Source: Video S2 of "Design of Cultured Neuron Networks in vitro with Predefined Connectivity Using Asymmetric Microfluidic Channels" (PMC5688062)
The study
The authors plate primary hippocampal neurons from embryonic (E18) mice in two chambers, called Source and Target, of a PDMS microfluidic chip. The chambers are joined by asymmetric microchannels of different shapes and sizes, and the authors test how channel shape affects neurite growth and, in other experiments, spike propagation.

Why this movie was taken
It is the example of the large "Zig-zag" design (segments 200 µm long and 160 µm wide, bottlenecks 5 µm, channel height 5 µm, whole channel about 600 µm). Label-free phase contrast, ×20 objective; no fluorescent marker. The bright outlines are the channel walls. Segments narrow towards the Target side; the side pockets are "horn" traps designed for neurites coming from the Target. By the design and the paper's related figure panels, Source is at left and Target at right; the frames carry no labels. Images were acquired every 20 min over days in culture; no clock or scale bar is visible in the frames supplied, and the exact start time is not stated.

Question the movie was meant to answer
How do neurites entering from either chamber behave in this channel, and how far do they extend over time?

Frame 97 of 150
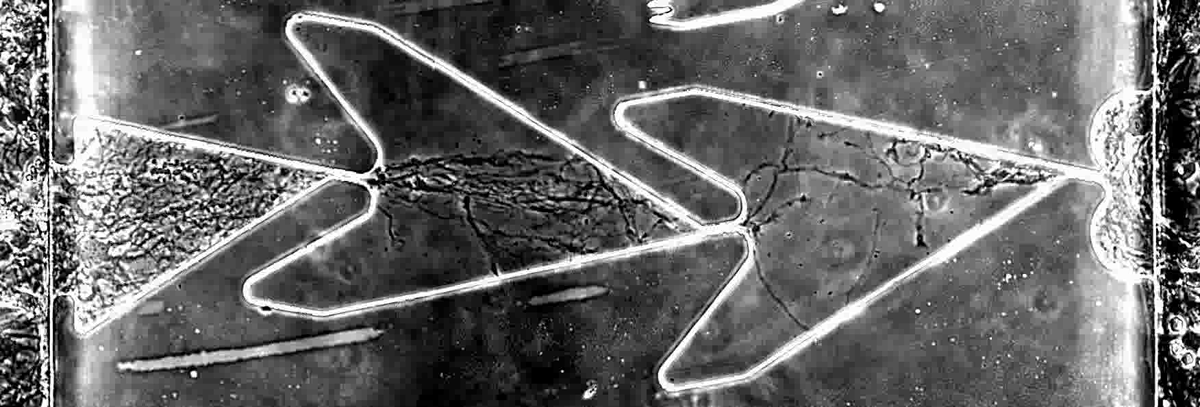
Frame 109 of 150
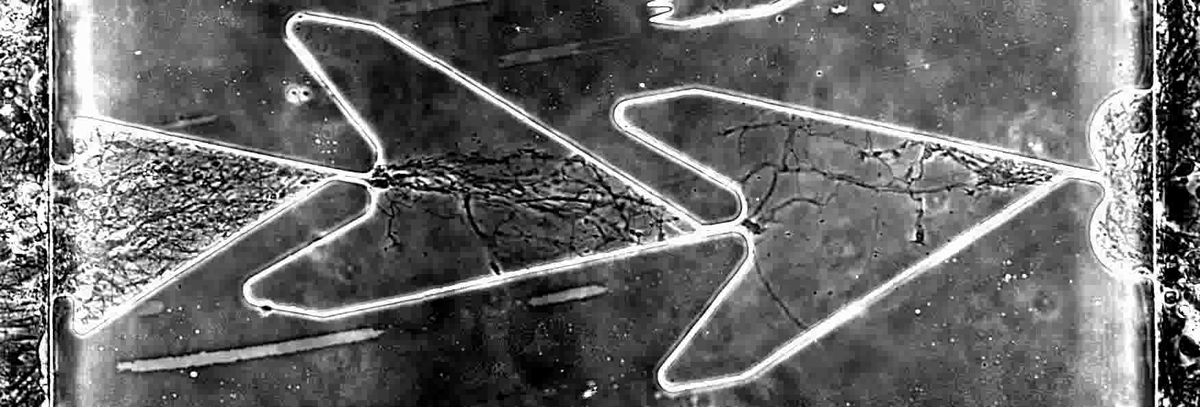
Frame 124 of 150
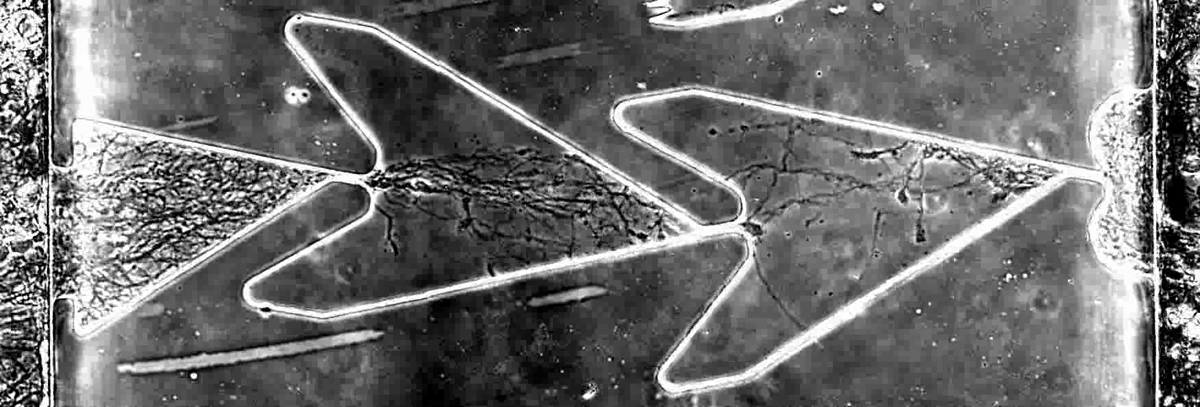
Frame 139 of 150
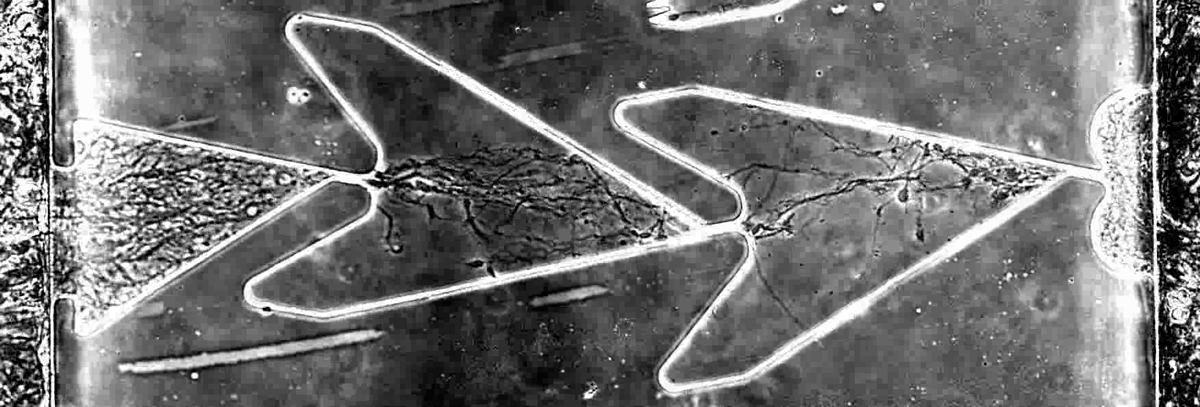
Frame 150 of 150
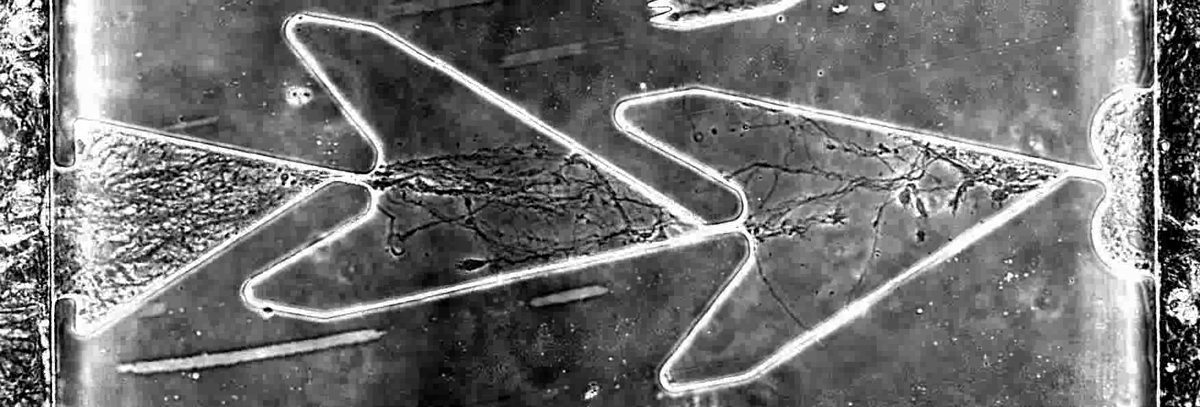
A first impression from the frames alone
A dark spindle faces back toward the lower horn, with its process running to the second bottleneck. Seen: a dark body appears beside the wall remnant after frame 132 and enlarges by frames 141 to 150 into a blunt spindle facing the lower horn, with a trailing process toward the second bottleneck. Inference: this is the polarity expected of a neurite growing from the Target direction along the wall into a horn, so it is the best candidate in the movie for reverse passage. Alternatives are a Source neurite that made a U-turn, the swollen cut end of the detached pioneer, or a squeezed non-neuronal cell. Each would change the verdict on one-sided growth differently.

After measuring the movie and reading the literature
A swollen nerve-fibre tip points back toward Source
Late in this one movie a single thick, dark body that looks like a nerve-fibre tip appears in the middle segment, points back toward the Source side and slowly lengthens, but the film cannot show which chamber it came from, and the paper already reports both backward growth and U-turns.

The decisive tests cannot be run or do not favour the first reading. No chamber dye or nuclear stain exists, no tip was seen crossing the second bottleneck, and the body's path to that bottleneck is not better than matched starting points in the mesh in any window (ranks 0.53, 0.72, 0.06, 0.17 after it appears). An earlier, unmatched test had made the last window look marginally special; that is withdrawn.

What is seen is one body, in one channel of one movie. Late in the recording a dark spindle appears just above the lower wall of the second segment, on the Source side of the stump left by the old steep strand. A masked threshold finds nothing in frames 129-132 and a body in all 18 frames from 133 to 150, growing from 17 to 168 pixels in area. Its leading edge moves 22 pixels (about 13 um) toward Source while its rear stays put; drift is at most 1.4 pixels. Fine projections mark the front. This fits a broad, slow neurite terminal better than a travelling cell, at about 75%, but a cell or a sprout from the stump is not excluded. The sudden look at frame 133 should be discounted, since every twelfth frame carries a raised difference, probably a codec refresh.

Origin is open. A short segment to the right darkens just before the body appears, favouring arrival from the right over the last 10-15 um only. Fibres bridge the last segment beforehand, so reverse passage was possible. But direction alone proves little: a second tip, apparently starting where a Source branch meets the old strand, also runs leftward at frames 140-147. I put a turned Source fibre at 40% and a Target fibre at 35%.

The exact event appears in 0 of 4 other movies opened. Thick terminals facing into horns are seen by eye in 2 of 4, S1 and S10, both in the Target-side segment; S4 lacks one, and S9 looks like this same channel.

The paper covers both origins. Fig. 3C shows this body unmarked. The text says that in large zig-zag channels neurites grew backward almost to the channel's beginning, with a mean near 58% of its length; this tip is at about 62%. It also reports turns up to 180 degrees and says a single trap can be overcome. Figs 1 and 2 and Support Fig. S1 add nothing on this body. What remains new is one unannotated example.

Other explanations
(a) Source neurite or branch that turned back, about 40% (counted within the 75%). For: the paper reports turns up to 180 degrees; a second tip in the same segment, apparently issuing where a Source branch meets the old strand's node, runs leftward at f140-147, so leftward polarity does not prove Target origin. Its own origin is also not proven. Against: the route from the body to the old steep strand is poor in all three windows (0.18, 0.176, 0.199 per px), and no turn was seen.
(b) Swollen end of the detached pioneer or a sprout from its stump, about 12%. For: the body starts beside the stump, T shape at f133; route cost to the stump is the lowest in two of three windows, as expected from being adjacent; the strand above thinned by f122-128. Against: the stump remains a separate dark object until about f147, and the body advances away from it.
(c) Squeezed cell, about 12%. For: 17 x 5 um, strong halo, inner texture at f146-150. Against: grows in place from 17 px area; no cell seen travelling in. A nuclear stain is needed.
(d) Compression artefact for the object itself, about 1%. Against: 18 consecutive frames, and it is visible in the published Fig. 3C. Its sudden onset may still be codec-sharpened.

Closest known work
Nearest: PMC5688062 (source, opened): same channel, shows this body unmarked and reports backward growth beyond a segment, horn entry and 180-degree turns. What is left as new is only the description of this one unannotated body. PMC11497309 (opened, selected passages): axons follow PDMS edges and sometimes turn at and block narrow tunnels; different device. PMC8229331 (opened, selected passages): same group's later chips with traps against opposite growth; burst-based. PMC4870373 (opened, selected passages): large growth cones advance slowly, in Aplysia, a loose analogue. PMC10146337 (not opened, abstract only): asymmetric channels between two hippocampal cultures.

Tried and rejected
First body threshold caught the wall before f142; replaced by a masked one. Kymograph: shows the leftward leading edge, no travelling front from bottleneck 2. Unmatched minimal-cost test: marginal link at f146-150; some routes hugged the wall. Matched test: ranks 0.53, 0.72, 0.06, 0.17 after the body appears and 0.97, 0.73, 0.82 in three windows before, so the site gains some connection late but never beats the null at 0.05. Pixel registration of S9 to this movie failed, so their identity rests on the eye. Searches for cell migration in low channels and one-way traps gave no closer case.

